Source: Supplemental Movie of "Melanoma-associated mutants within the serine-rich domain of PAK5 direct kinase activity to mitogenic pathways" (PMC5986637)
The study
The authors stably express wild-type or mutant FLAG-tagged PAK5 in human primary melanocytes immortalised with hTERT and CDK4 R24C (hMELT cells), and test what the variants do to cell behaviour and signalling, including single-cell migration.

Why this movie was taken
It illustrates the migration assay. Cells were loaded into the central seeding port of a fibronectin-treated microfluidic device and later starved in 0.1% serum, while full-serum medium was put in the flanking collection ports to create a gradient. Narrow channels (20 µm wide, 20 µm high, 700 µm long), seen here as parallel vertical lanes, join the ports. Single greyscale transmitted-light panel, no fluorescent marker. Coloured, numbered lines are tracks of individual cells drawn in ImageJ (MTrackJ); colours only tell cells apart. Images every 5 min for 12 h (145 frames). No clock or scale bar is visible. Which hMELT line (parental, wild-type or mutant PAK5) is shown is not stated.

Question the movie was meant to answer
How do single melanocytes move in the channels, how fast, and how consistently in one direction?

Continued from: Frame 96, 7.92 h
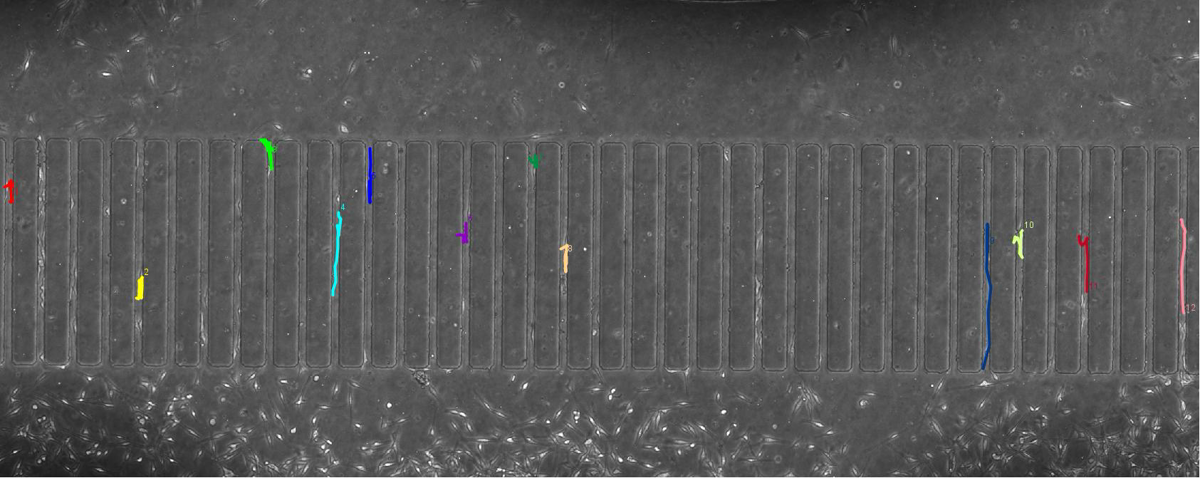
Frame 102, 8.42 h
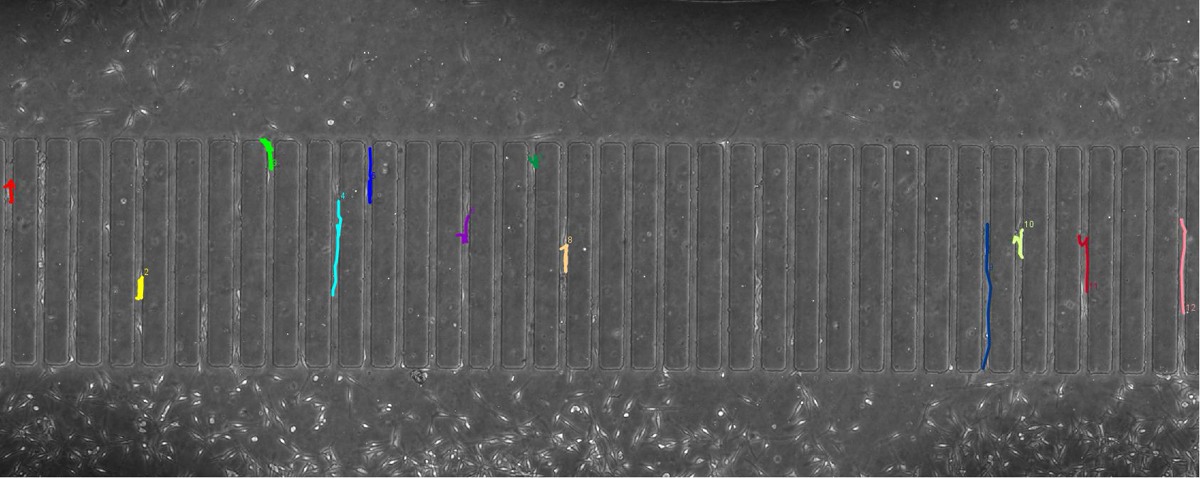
Migration resumes selectively after the low-displacement phase, in both directions. Cell 4's track gains about 40 µm toward the upper chamber, marked at 8.00 h, reaching where its bright body had moved ahead; its front was therefore probably pulling the cell along. Cells 6 and 8 gain perhaps 20 µm the same way. Cell 9 goes the other way: its label drops by about 80 µm at 8.00 h, and cell 3 moves some 40 µm down its channel. The largest single move is thus away from the expected serum source, which again suggests individual polarity more than shared guidance.

In cell 9's lane, an untracked melanocyte that entered from the seeding-side mouth climbs behind it with a bright, narrow body, so the two now approach each other. Below cell 11's track end, the stretched material shortens from its seeding-side end, consistent with adhesion release and myosin-driven retraction, though which cell it belongs to is unclear. Seeding-chamber cells change shape individually, without another shared contraction.

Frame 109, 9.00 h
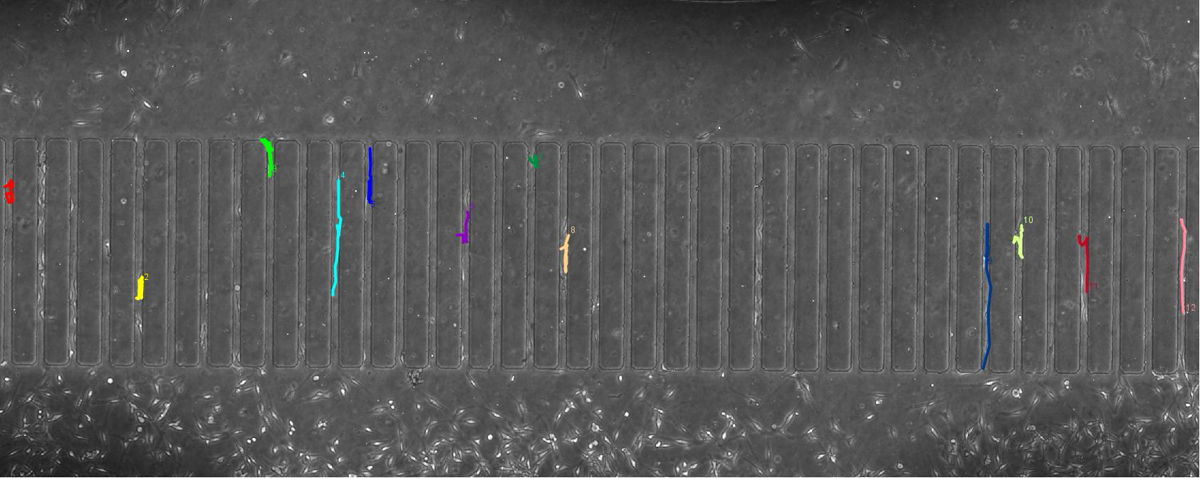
Cell 4 is now in a sustained run, which requires its front to keep gripping while its rear releases. Its track gains about 60 µm toward the upper chamber, marked in similar steps at 8.50 and 9.00 h, averaging near 2 µm/min. Cell 8 moves up about 25 µm. Other cells repolarise: cell 5 ends its retreat and comes back down about 65 µm by 9.00 h, cell 3 gains 20–30 µm toward the crowd, and cell 9 rebounds about 75 µm by 8.50 h and falls again by about 60 µm at 9.00 h. Upward and downward moves are thus balanced, so serum attraction is not established.

Untracked cells move most steadily. The one behind cell 9 keeps climbing near 2 µm/min, and in cell 12's lane a small bright body starts up from near the old track end at about 8.58 h; it could be cell 12 turning round or a different cell.

Between cells 2 and 4, a cell at the seeding-side mouth draws its bright rear into the channel, probably by myosin-driven retraction as it follows the stretched cells ahead. In the next channel toward cell 4, an elongated untracked cell becomes spherical by 8.83 h and remains so at 9.00 h. This could be mitotic rounding or contraction with weakened adhesion; no division is visible yet.

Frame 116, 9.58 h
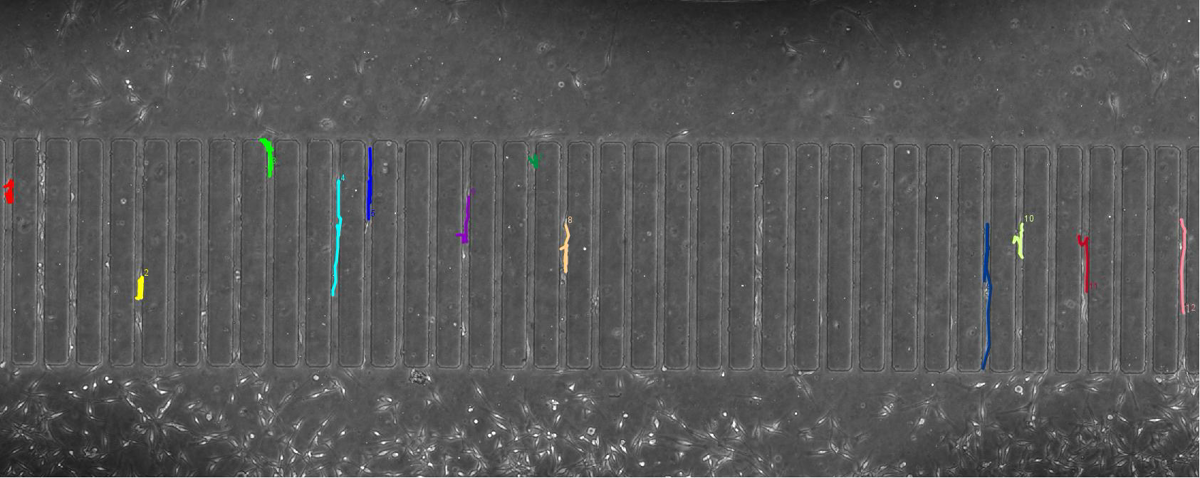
Several melanocytes move toward the upper chamber at once, and one divides inside a channel. Cell 6 gains about 50 µm, while a separate cell well behind it and another near the seeding-side mouth each climb a similar distance. Shared lane conditions, such as local serum or fibronectin, or contact from behind could align their polarity; the frames cannot separate these. In cell 12's lane the small untracked body climbs about 85 µm, near 2.7 µm/min, without visible reversal. Cell 8 also rises about 30 µm.

Cells 5 and 9 travel toward the crowd. Cell 5 gains roughly 50 µm, and its bright, narrow body is already beyond the track end by 9.33 h, so it is crawling steadily, not jumping. Cell 9 retreats another 75 µm, and its body can be followed downward while the untracked cell in its lane climbs to meet it near 9.50 h. Cell 4 gains nothing, so its run has ended for now.

In the lane between cells 2 and 4, the cell spherical since about 8.8 h is two bodies aligned with the channel at 9.58 h. Long rounding followed by splitting along the lane fits mitosis and cleavage.

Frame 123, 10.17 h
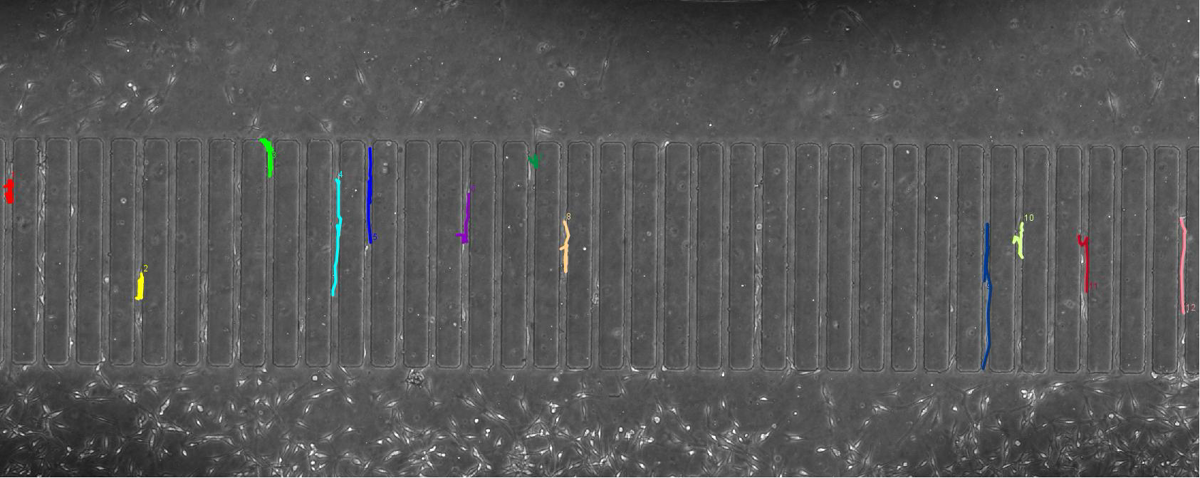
Traffic in the channels is two-way, and opposing cells now meet. Cell 5's bright body keeps moving ahead of its track from 9.67 h, before the track adds about 70 µm at 10.00 h. Its advance of roughly 2 µm/min without visible reversal implies a stable protrusive front, probably with rear release matched to it. Behind it in the same lane, the cell wedged at the seeding-side mouth edges upward by only 20–30 µm, so the two are converging but still some 300 µm apart. In cell 9's lane the climbing cell reaches cell 9 by about 9.7 h; neither visibly passes, and cell 9 is not re-marked, so contact may have stopped both.

Untracked cells in the lanes of cells 6 and 7, and in one between cells 5 and 6, each rise about 40 µm, and the fast climber in cell 12's lane passes the upper end of that track, having covered roughly 220 µm since 8.58 h. Their shared direction could reflect serum guidance, but cells entering from the crowd can only go that way, so confinement explains most of it.

The body well behind cell 6 rises another 20 µm by about 9.75 h, then stalls. Cells 1 and 3 edge toward the upper chamber and cells 2 and 4 slightly; cells 8 and 10 barely change. The divided pair in the lane between cells 2 and 4 elongates along the channel by about 10.0 h.

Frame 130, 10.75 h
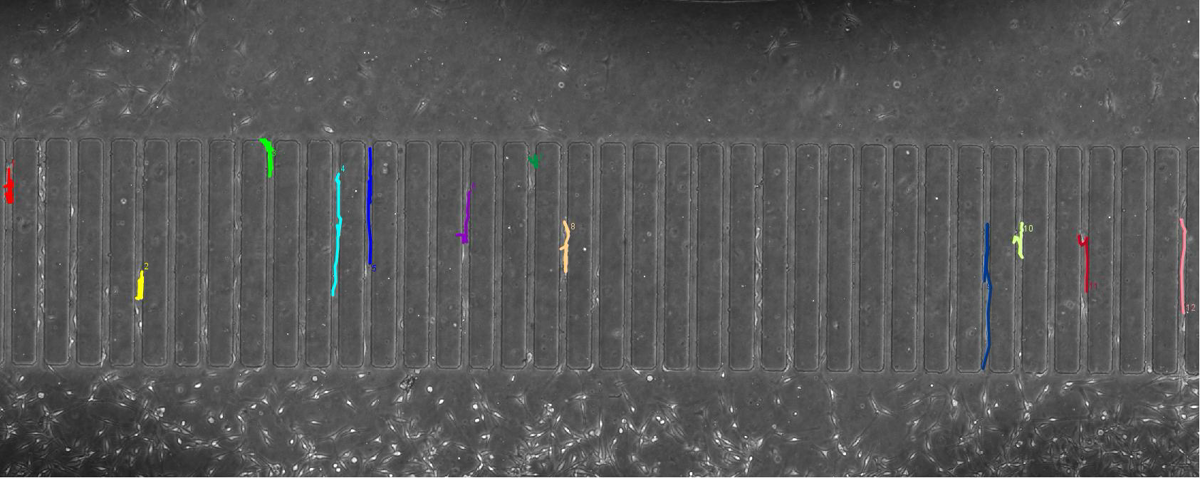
Cell 5 keeps up its persistent crawl toward the crowd, so its front and rear remain well coordinated. Its bright body leads the old track end by 10.25 h, before the track adds about 60 µm at 10.50 h, and the body then moves on past it. That averages roughly 2 µm/min. The cell behind it in the lane rises only about 20 µm, narrowing the gap to roughly 200–250 µm, so neither has yet met a cell that could trigger contact inhibition.

Cell 1 climbs about 35 µm toward the upper chamber, while cell 10's label slips back toward the crowd by a similar distance. In cell 7's lane, an untracked cell just below the old track, possibly cell 7 itself, moves some 30–40 µm toward the crowd, whereas the climber in cell 12's lane continues upward beyond that track. Opposite moves at the same time again point to individual polarity. Cells 3, 6 and 8 barely change.

A melanocyte appears inside the seeding-side mouth of cell 4's lane by 10.50 h and stays there, probably a new entrant. At the mouth of cell 7's lane an elongated cell shortens and rounds by 10.75 h. In the crowd nearby, a few cells become compact and round by 10.50 h, but none visibly divides.

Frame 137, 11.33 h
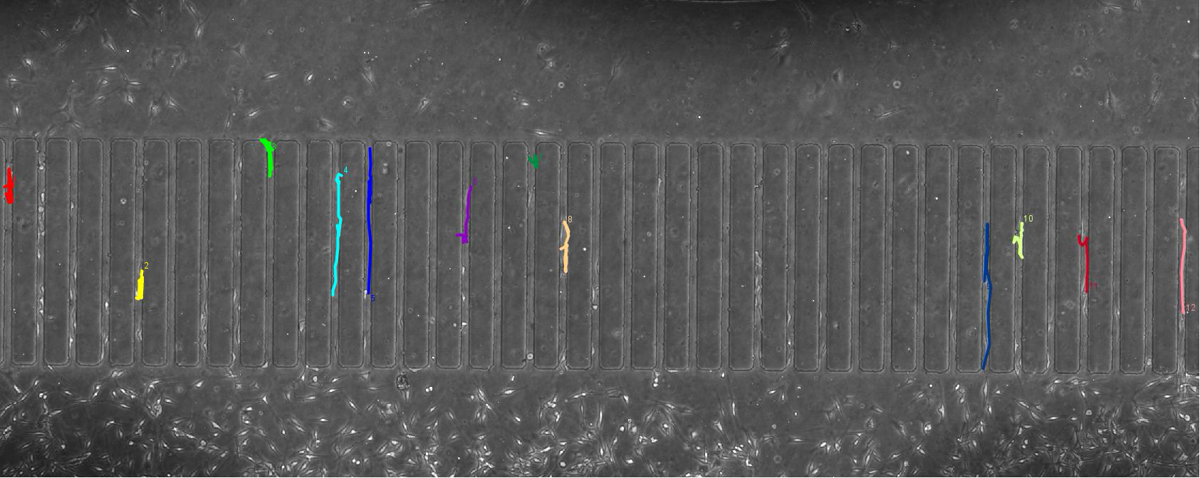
Cell 5 continues its long run toward the crowd without a clear pause. Its track gains about 85–90 µm, marked at 11.00 h near its leading edge, and its bright body then advances steadily up to that mark, about 55 µm between 10.83 and 11.33 h, near 2 µm/min. A cell ahead in its lane rises only slightly, leaving a gap of roughly 150 µm. Cell 10's label returns to the upper end of its path and cell 3 edges upward, while cell 1's label slips back toward the crowd; the remaining marked cells change little.

Melanocytes in cell 6's lane retreat and contract: the stretched cell below the track shrinks to a small bright body by 11.00 h and withdraws toward the crowd, and material lower down gathers into separate bright bodies. Actomyosin contraction with weakened adhesion fits, though division or damage cannot be excluded.

At the seeding-side mouth of cell 7's lane, the rounded cell is spherical by 10.83 h and stays so without splitting. In the crowd near the clump, two cells that had been spherical since about 10.75 h each become two-lobed at 11.25 h and two adjacent bodies by 11.33 h, fitting mitosis and cleavage.

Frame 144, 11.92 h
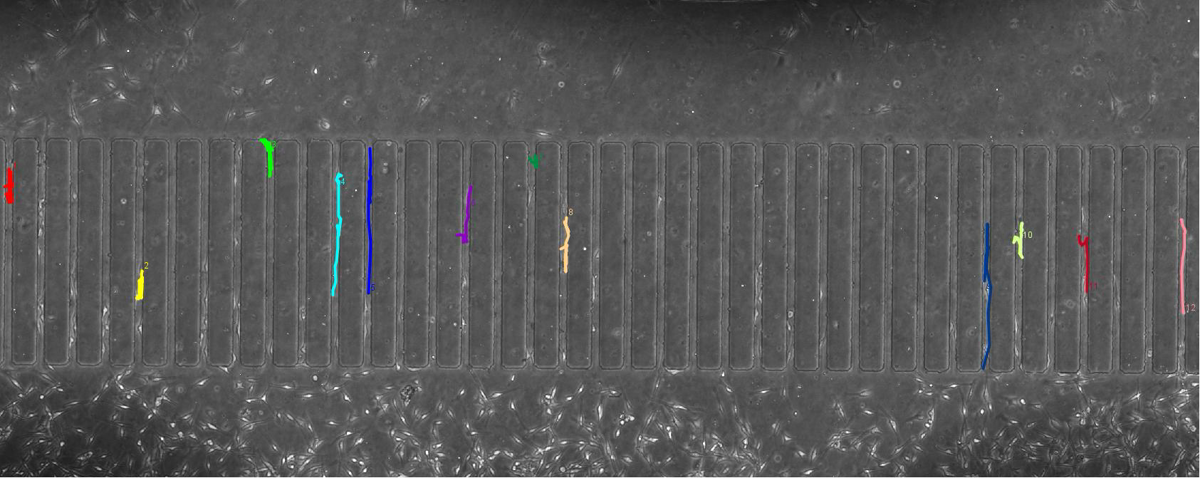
Individual polarity switching, more than net travel, marks the end of the movie. Cell 10's label drops about 45 µm toward the crowd at 11.50 h after its recent return upward, so this cell is oscillating, probably with competing fronts at its two ends. Cell 6 reverses too, its label dropping roughly 50 µm, and cell 4's slips back slightly. Cell 1 recovers upward and cell 8 gains perhaps 15 µm toward the upper chamber. Cell 5's bright body keeps crawling toward the crowd past its last mark.

Behind cell 10, an untracked melanocyte climbs roughly 40–60 µm without visible reversal, so persistent crawling remains possible in the same lane. The spherical cell at the mouth of cell 7's lane splits into two bodies from 11.42 h, and these stretch along the channel by 11.92 h. After more than half an hour of rounding, this fits mitosis followed by daughter re-spreading.

Across 12 h, runs near 2 µm/min alternate with pauses and reversals, in both directions. Channels impose the axis, while persistence varies between cells; serum guidance remains unproven.

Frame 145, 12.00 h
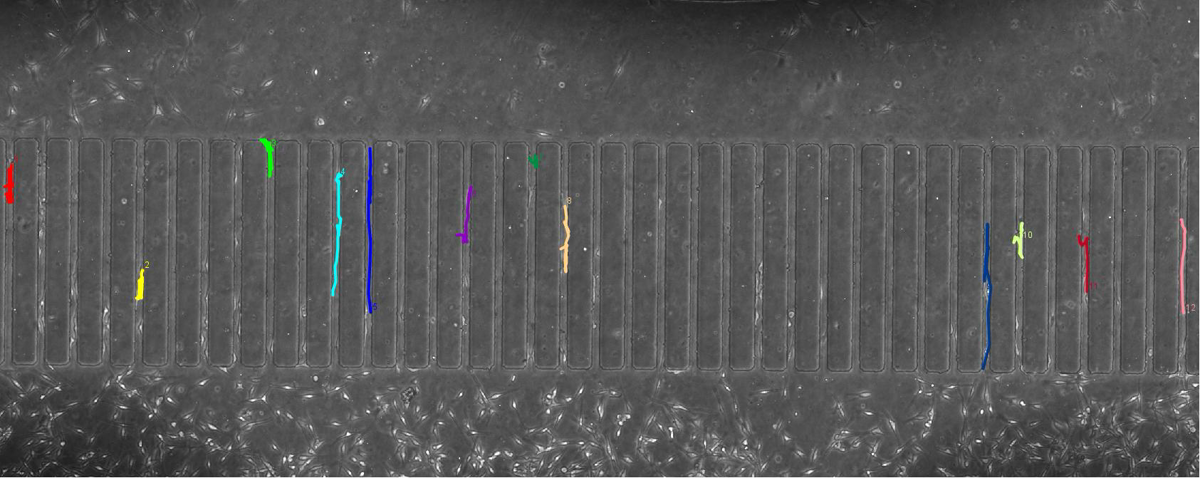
Cell 5 is still migrating toward the crowd, with its front–rear polarity intact. Its track gains about 60 µm, but its bright body was already past the old track end at 11.92 h, so this is half an hour of crawling near 2 µm/min marked at once. Another bright body now lies just ahead in its lane, so contact may be imminent, but no recoil is visible.

Cell 8 gains roughly 35 µm and cell 1 perhaps 20 µm toward the upper chamber. The labels of cells 4 and 6 return upward after their recent slips, probably another brief polarity switch in each. The other tracked cells barely change or are no longer marked.

Cell 5 has covered about 500 µm since entering near 3 h, averaging near 0.9 µm/min including pauses and one temporary reversal. The tracked cell that travels furthest down its lane thus moves away from the expected serum source, which suggests that self-sustained polarity can outweigh any guidance here.

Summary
The melanocytes crawl along one axis set by the channel walls, probably by coupling actin-driven front protrusion and fibronectin adhesion to myosin-driven rear release. Early on they mostly spread, with rounded seeding-chamber cells flattening by 0.83 h. From about 1.33 h many contract, patch by patch, peaking near 1.75 h; they re-elongate by about 2.67 h, and the chamber is dominated by spindle shapes at 3.58 h. Cell 9 enters from the crowd near 1.5 h and climbs about 430 µm by 5 h, then falls back in steps by some 200 µm until an oncoming cell meets it near 9.7 h. Cell 4 climbs about 360 µm in separate runs. Cell 5 goes the other way, entering from the upper mouth near 3 h and covering about 500 µm by 12 h despite retracing some 65 µm between 5.75 and 7 h. Cells 11 and 12 move toward the crowd, mostly between 4.4 and 7 h, until their marking ends. Cell 8 first drifts toward the crowd, then climbs about 200 µm from 6 h on. Untracked cells enter lanes from the crowd throughout, and at least eight cells probably divide, three of them inside channels.

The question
Partly answered. Single melanocytes move in runs separated by pauses and reversals. Runs reach roughly 2–2.7 µm/min, the longest steady one being an untracked cell in cell 12's lane that climbs about 220 µm in 80 minutes. Cell 5 averages about 0.9 µm/min including pauses, and several cells move far less. Persistence varies: cells 4, 11 and 12 largely keep one direction once moving, cells 5, 8 and 9 reverse, and cells 2, 3 and 10 go back and forth. In other cell types, straight narrow channels give unusually high persistence [PMC3112217]; most cells here fall short of that. Direction is mixed, with six of twelve cells ending nearer the upper chamber, three nearer the crowd and three almost where they began. The tracks at 3.58, 7.17, 9.58 and 12.00 h show this. Half-hourly marking blurs short pauses, doubling back hides reversals, and the marks of cells 7, 11, 12 and 9 stop at 4.5, 6.0, 7.0 and 9.5 h. Distances are scaled from channel length, the gradient is unseen, and without an identified line or comparison no PAK5 effect can be judged.

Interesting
1. Many seeding-chamber cells contract between 1.33 and 1.75 h, each patch within about ten minutes, then recover within the next hour. A shared mechanical, thermal or medium disturbance may have triggered actomyosin contraction or weakened adhesion. I am confident of the shape change, not the cause. Log flow and temperature, and repeat with a ROCK inhibitor and an adhesion marker.

2. Cell 5 crawls away from the expected serum source toward the crowd, as do cells 11 and 12 while marked, yet other cells climb in neighbouring lanes. Self-sustained polarity, a decayed gradient or attractants secreted by the crowd could explain this. The direction is clear; the cause is a guess. Image a dextran tracer, remove or swap the gradient, and compare channels facing an empty seeding port.

3. Probable divisions occur inside channels (3.67, 9.58 and 11.42 h) and in the crowd (5.50, 6.58 and 7.17 h, and two at 11.25 h), despite the starvation step. Each shows a round phase and then two bodies, several of which re-spread. CDK4 R24C, an inhibitor-resistant kinase [PMC5849158], may sustain cycling, or serum may remain; daughters might also reset polarity. I am fairly confident of division. Use a histone or FUCCI reporter, add a CDK4/6 inhibitor, and track daughter directions.

